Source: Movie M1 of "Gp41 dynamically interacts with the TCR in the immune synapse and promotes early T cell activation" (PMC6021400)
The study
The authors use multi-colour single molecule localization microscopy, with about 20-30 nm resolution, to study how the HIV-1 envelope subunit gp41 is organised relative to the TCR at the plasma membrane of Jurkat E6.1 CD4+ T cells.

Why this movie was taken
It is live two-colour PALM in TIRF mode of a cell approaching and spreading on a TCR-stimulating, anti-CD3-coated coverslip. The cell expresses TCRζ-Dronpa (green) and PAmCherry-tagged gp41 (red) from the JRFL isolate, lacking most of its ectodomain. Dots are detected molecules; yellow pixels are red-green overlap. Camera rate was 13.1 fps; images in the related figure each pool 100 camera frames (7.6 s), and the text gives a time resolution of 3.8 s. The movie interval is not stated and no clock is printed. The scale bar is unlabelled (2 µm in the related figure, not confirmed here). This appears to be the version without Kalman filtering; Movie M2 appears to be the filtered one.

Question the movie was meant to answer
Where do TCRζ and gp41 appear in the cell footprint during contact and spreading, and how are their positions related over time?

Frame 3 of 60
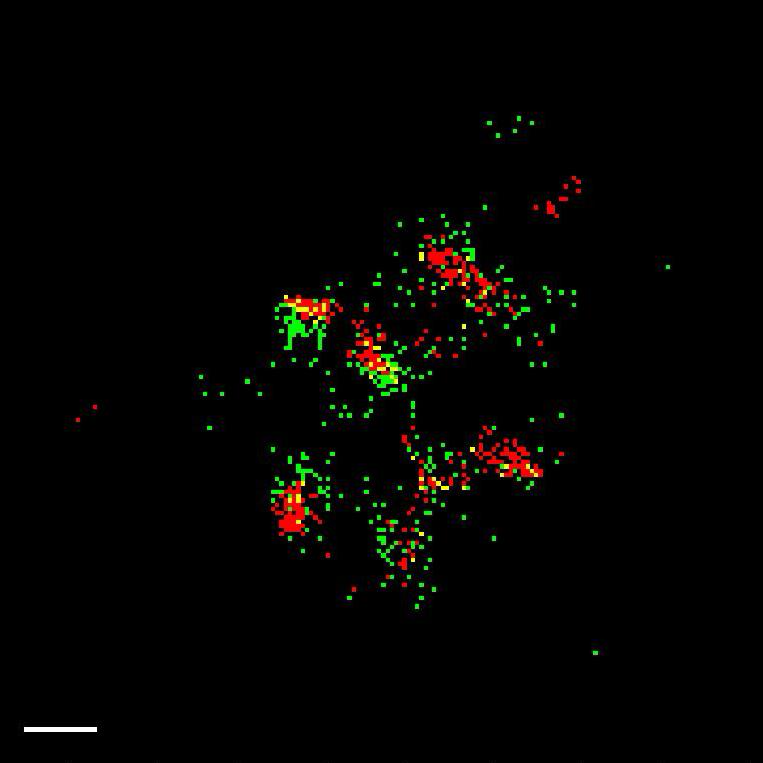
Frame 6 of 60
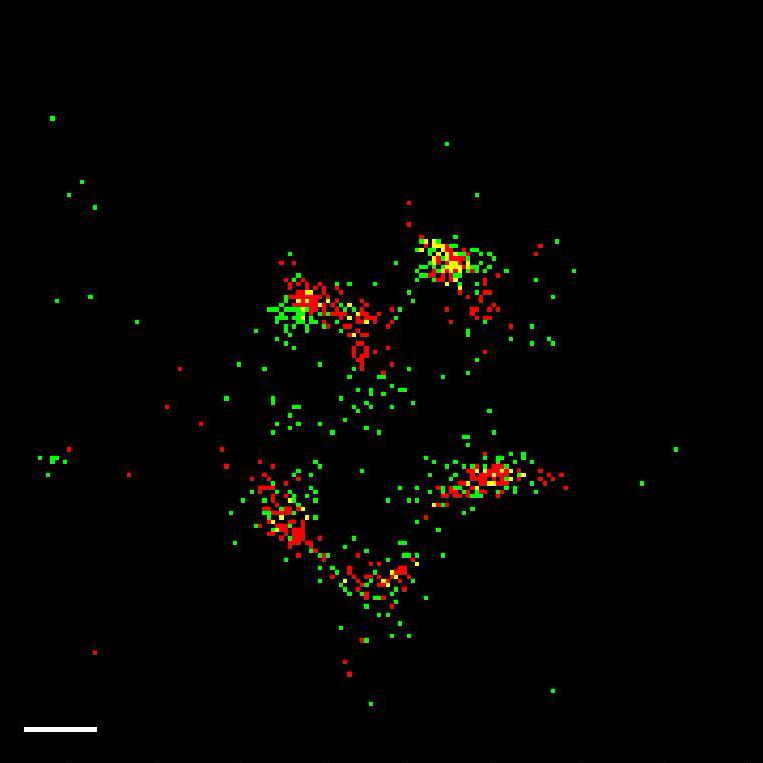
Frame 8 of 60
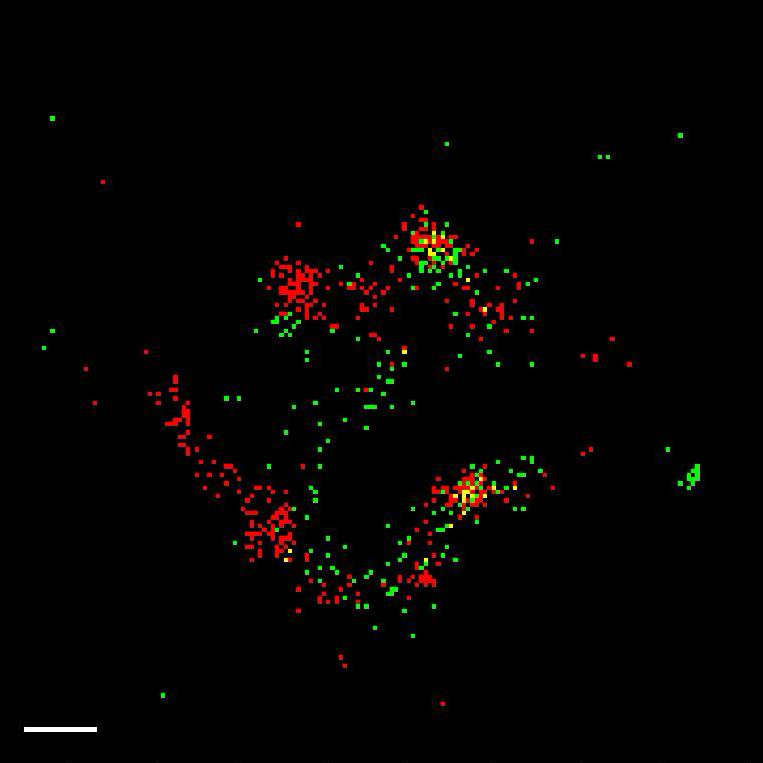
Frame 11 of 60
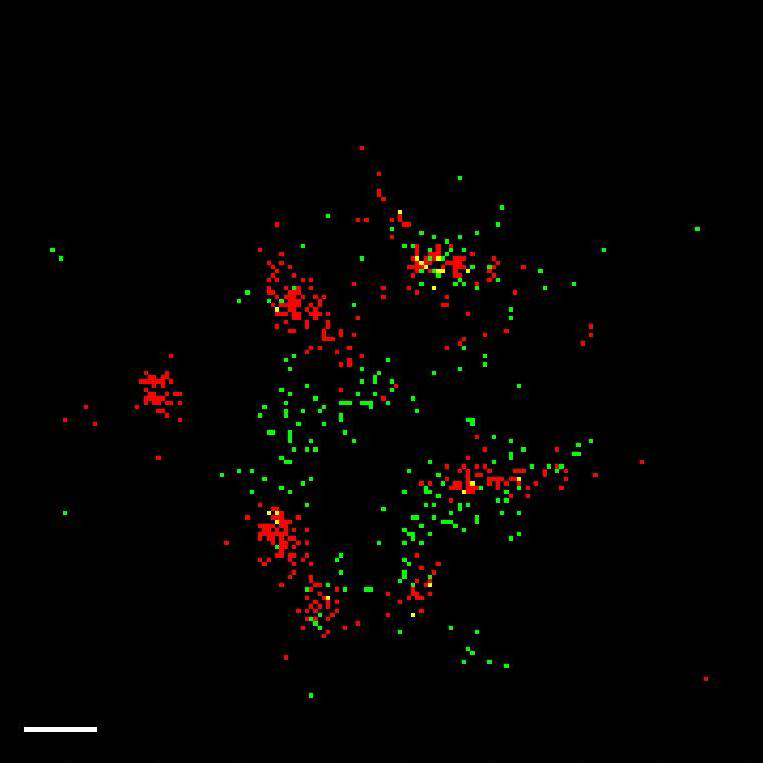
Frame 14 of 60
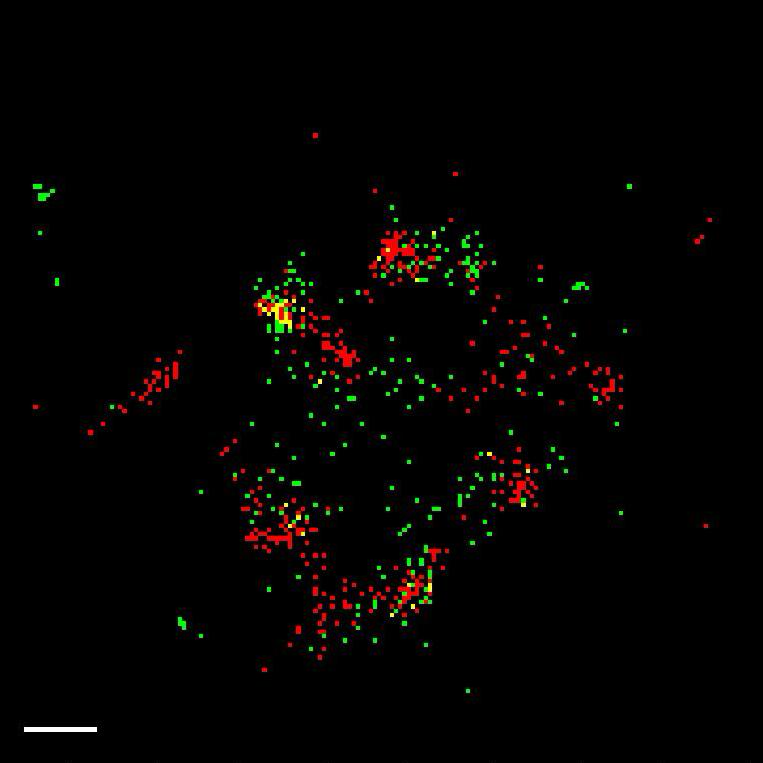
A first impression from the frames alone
The gp41-strand-with-TCRζ-end motif recurs from the first contacts, earlier than the notes recognised. Seen: the notes describe recurrence of the inner TCRζ cluster at frames 20-38, but a similar arrangement is present in frames 2-3 (central contact with gp41 toward the outer contact and TCRζ on the inner side), loosely in 4-6 and 14-16, strongly in 18-27, and again in 32-37. By eye, the TCRζ end sits at a similar distance and direction from the same outer contact each time, about 1-1.5 scale bars inward. The gp41 usually stops near the TCRζ edge. Inference: one long-lived membrane fold or microvillus with a fixed composition order may repeatedly settle on the glass, instead of new clusters forming at random. A spot on the glass with more anti-CD3 could give the same recurrence.

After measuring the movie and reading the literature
TCR cluster returns beside a gp41-rich strand
In one spreading T cell, antigen receptors clustered two clear times and a third weak time at nearly the same place beside one contact, just beyond a band of the HIV protein gp41, but receptor counts at the cell's other contacts fluctuated just as much, so a special recurring structure is not shown.

The test the mechanism needs, a membrane or axial signal in this cell, does not exist in the data. A second cell does not exist either: M2 is the same cell. The claim is therefore about one contact in one cell.

The claim was that a gp41 strand ending in TCRζ recurs at one place from the first contacts. The place holds up. In 20 of the first 42 frames an inner TCRζ peak lies 25.4 ± 2.6 bins from the upper-left contact at 47 ± 6.5 degrees. That search was window-limited, so I also tested all directions from four contacts. Green is a three-image and red a two-image running pool; I therefore repeated the test on equal, non-overlapping windows of new detections. The upper-left contact at 60 degrees passed 6 of 12, 6 of 12 and 6 of 11 windows; no direction at the other three contacts passed more than one.

The recurrence is weaker than described. New TCRζ detections give two clear bursts (steps 2-3 and 18-22) and a weak third, chiefly one step of 11. Frames 14-16 mostly fail. The first burst is a mixed contact, with gp41 about one bin from TCRζ, rather than a strand with a TCR end. Most importantly, TCRζ at the site fluctuates no more than at the other contacts (variance ratio 3.8 against 2.6-4.4) and follows total green in part (correlation 0.57). I first took its changing share of green as evidence against a whole-image effect; that argument does not survive the comparison. Some local change is still seen, such as fading at frame 5 when total green peaks.

gp41 does remain between bursts, but over a broad 15-60 degree sector and sparsely in some steps.

The site shifts about 14 bins across the image, mostly alongside the upper-left contact, leaving about 5 bins of relative movement. This favours attachment to the cell over an antibody spot on glass, subject to unmeasured stage drift. A persistent ridge fits. Repeated settling of a fold with fixed composition is untested, and the mixed first contact speaks against fixed composition.

Fig 2D displays the second and third episodes (7.6, 15.2, 45.6, 53.2 s) without comment in the text read; its zoom is on the next contact and it begins near movie frame 21. The paper already involves ruffles and microvilli. The nearest opened work, PMC5821895, shows TCR separating from CD45 in early microvillar contacts. What is left as new is small: TCR returning to one contact-relative position in one cell.

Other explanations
1. Shared rise and fall of Dronpa detection or TIRF contact, giving apparent recurrence at a site that was always present (25%). For: the site fluctuates no more than the four contacts and correlates 0.57 with total green. Against: it fades at frame 5 when total green peaks, and in steps 26-28 while total green is 108-140. My earlier argument that a failed constant-share model (chi2 120, 36 df) excludes this is withdrawn: most contacts fail it similarly.

2. Chance plus selection of one contact after viewing (10%). Against: the 24-angle, 4-contact control.

3. Repeated settling of one fold of fixed composition, the first reader's reading (10%). For: cell-attached position. Against: mixed composition in frames 2-3 and loss of TCR while some gp41 stays, which whole-fold lift-off would not give.

4. Anti-CD3-rich spot on the glass (5%). Against: about 14 bins of lateral movement; residual stage drift cannot be measured here, though Methods say drift was corrected.

Colour misregistration is unlikely: whole-frame offset is at most about 1 bin, and contact offsets differ in direction. Unequal averaging is excluded as the cause because the pattern survives equal windows.

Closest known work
Nearest, opened in passages: PMC5821895, live two-colour SMLM of Jurkat cells on anti-CD3, with TCR separating from CD45 in early contacts identified with microvilli. Same: nanoscale separation of TCR from another membrane protein in early contacts during spreading. Differs: CD45 rather than gp41; no return of TCR to one site in the passages read.

PMC6021400 (source, opened): same cell, early gp41-TCR contacts that separate with time; recurrence not described.

PMC8222282 (opened in passages): CD45 pre-excluded from microvillus tips, transient contacts. Differs: no gp41.

PMC10036606 (abstract only): small stabilised microvillar contacts. PMC6364556 was not available.

Left as new: only that, in 1 cell, TCR clustered twice clearly and once weakly at one position relative to one contact.

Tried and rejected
Successive images as independent evidence: rejected. Constant-share test as proof of site-specific change: withdrawn, since contacts fluctuate as much. General inward TCR polarity: rejected; the lower-left contact is inward in most frames, the right contact mostly outward. Persistence of gp41 exactly on the axis: not supported; it is spread over about 15-60 deg. A brightest-step comparison was circular and is not used. Anchor jitter in frames 8-9 was handled by a 5-frame median in a check. A red-green window mismatch as the cause: rejected by equal windows.

